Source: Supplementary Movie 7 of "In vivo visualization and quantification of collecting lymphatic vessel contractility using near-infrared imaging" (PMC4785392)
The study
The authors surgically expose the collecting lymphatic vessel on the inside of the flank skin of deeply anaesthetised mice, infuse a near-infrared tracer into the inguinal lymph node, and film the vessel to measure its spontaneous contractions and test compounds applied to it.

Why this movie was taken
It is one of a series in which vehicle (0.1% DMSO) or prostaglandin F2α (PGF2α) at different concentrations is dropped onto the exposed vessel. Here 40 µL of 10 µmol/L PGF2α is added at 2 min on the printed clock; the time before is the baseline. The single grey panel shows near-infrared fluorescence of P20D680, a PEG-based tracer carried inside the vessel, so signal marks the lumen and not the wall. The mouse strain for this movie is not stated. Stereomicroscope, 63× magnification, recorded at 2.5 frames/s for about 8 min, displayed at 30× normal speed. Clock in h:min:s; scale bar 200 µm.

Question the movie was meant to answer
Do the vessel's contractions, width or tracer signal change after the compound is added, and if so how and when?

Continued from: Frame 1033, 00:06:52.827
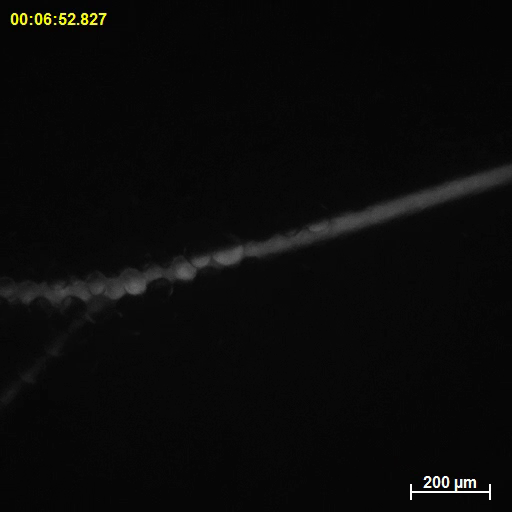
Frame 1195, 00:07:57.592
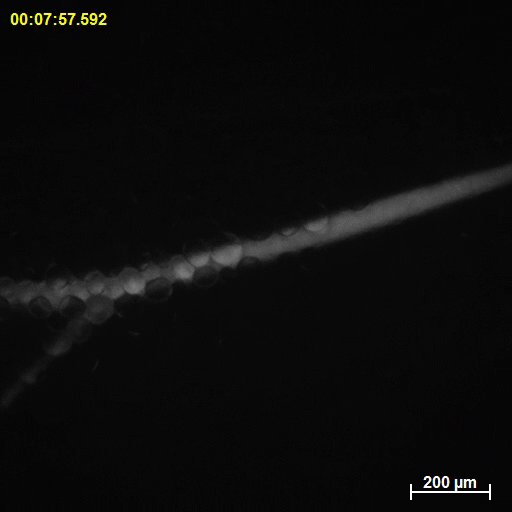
The lymphatic is still pumping nearly six minutes after PGF2α, with beats near 7:04, 7:22 and 7:42, about 18–19 s apart. In the last of these the covered segment and junction are already squeezed at 7:43.2, with the far end wide. The adjoining bare segment thins by 7:44.8, and the far end narrows by 7:47.2, before its neighbour visibly refills. Here, drainage back into relaxing neighbours explains the far-end narrowing less well; late contraction there or onward outflow fits better.

Refilling starts around 7:48.8 and takes about 8 s. By 7:56.8 the middle is near 60–65 µm, branch-facing adipocytes are partly backlit, and the branch fills alongside the trunk, again suggesting shared filling. At 7:57.6 those adipocytes and the branch base have just begun to dim while the bare stretch is still wide, so the next beat is starting at the junction, about 16 s after the last.

The vessel therefore responded after the drop with early faster beating and sustained constriction, then partial recovery with dimmer P20D680. FP-receptor signalling probably drove the constriction, but vehicle is needed for comparison; the remaining narrowing could be tone or lower filling.

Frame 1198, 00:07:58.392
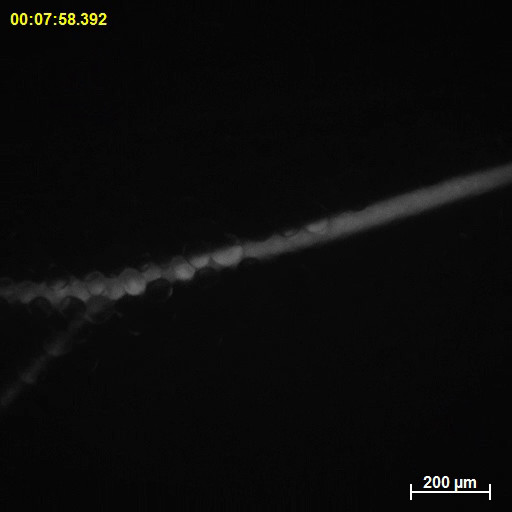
The beat just starting at 7:57.6 spreads through the lymphatic as the recording ends, about 16 s after the previous onset. In these 0.8 s the branch-facing adipocytes lose most of their partial backlight, the branch base dims and the adjoining bare segment narrows by roughly a quarter. The middle of the bare stretch narrows less, and the far end does not narrow. This pattern, repeating the 5:01.6 and 5:19.2 onsets, fits excitation starting near the junction and spreading outward through coupled muscle, although uneven filling could delay visible narrowing farther along.

The outer branch still holds P20D680 while its base empties, again suggesting that the base contracts with the trunk.

Pacemaking therefore persists almost six minutes after PGF2α, without the earlier 8 s cycle but still slightly faster than the untreated average. The strongest drive has probably waned through FP-receptor desensitisation or dilution of the compound, while some of it remains. How deep this squeeze becomes isn't seen.

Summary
The collecting lymphatic is a muscle-walled tube whose coupled cells presumably fire pacemaker-driven action potentials; each beat squeezes the P20D680-filled lumen, which then refills. Filming starts as it refills from an unseen squeeze. It then beats five times before PGF2α, with narrowing near 0:14, 0:40, 1:00, 1:27 and 1:46, about 23 s apart on average, and relaxes each time to a resting lumen of about 80 µm.

The drop at 2:00 displaced the tissue. Beats began near 2:04 and 2:17, with a probable one by 2:24, and refilling fell progressively short. At about 2:28 the covered segment squeezed and did not re-open. For some 40 s the adjoining lumen stayed near half its resting width, with beats averaging about 8 s apart. By 3:12 the bare stretch refilled to roughly three-quarters (60–65 µm), and it stayed at that plateau to the end. Beats slowed to about 13–14 s apart by 3:13–5:02, then to 16–19 s up to 7:58, still faster than the untreated average. P20D680 signal never recovered.

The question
Yes, all three change, clearly in timing and less certainly in cause. Width falls by about half within roughly half a minute of the drop, then recovers only to about three-quarters, in a step by 3:12 and not gradually (compare 0:38, 2:36–2:51, 3:12, 5:16 and 7:57). Beats go from every 19–26 s to about 8 s, then 13–14 s, then 17–18 s. Strokes next to the adipocytes are small during the constriction. Afterwards the middle narrows by about a third per beat, against less than a fifth before the drop. Tracer signal in the refilled bare lumen ends at less than half its value just before the drop, more than the narrowing explains.

The study's vehicle movie shows a different vessel given the same volume of 0.1% DMSO. The image is disturbed in the same way, but the lumen does not constrict, beats stay about 14 s apart and the tracer fades only modestly. The 1 µmol/L movie shows a brief, weaker narrowing with beats 6–7 s apart, and the 60 µmol/L movie a halving of width that never re-opens. So liquid alone is an unlikely cause, and a graded PGF2α effect, presumably through FP receptors, fits best. Each is a single vessel and no receptor was blocked. The extra fading here is probably more than bleaching, so diluted or reduced tracer inflow is likely but unproven.

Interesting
1. The beat's leading site moves. The bare stretch narrowed 1–2 s before the covered segment in all five untreated beats. The order first reversed at 2:28, varied until 3:42, and the junction side led consistently from 3:56. PGF2α might activate a pacemaker near the junction. Elsewhere the initiation site can switch and partly follows local pressure or wall tension (PMC7600536), so altered filling could do the same. I am fairly sure of the order and unsure of the cause; these lags are also much longer than conduction at 8–10 mm/s would give. Calcium imaging in lymphatic muscle, with vehicle, would test it.

2. Lymph seems to move into neighbours during each squeeze: the far end and outer branch widen as the trunk narrows, then thin as it refills. This happens before PGF2α too. It may be recycling between segments with no closed valve, or normal forward filling of the next segment, so stronger beats need not mean more transport. I am sure of the width changes and unsure of direction; tracking particles and labelling valves would show it.

3. Beating speeds up although the lumen is less filled, while lower pressure normally slows lymphatics. Isolated mouse inguinal–axillary lymphatics change rate only about 1.7-fold over a wide pressure range (PMC12632312), whereas this vessel briefly beat about three times faster. This suggests rate drive independent of stretch, although the late, smaller increase is weaker evidence. I am fairly sure of the rate, less of the mechanism; pressure-controlled isolated vessels with an FP antagonist would test it.

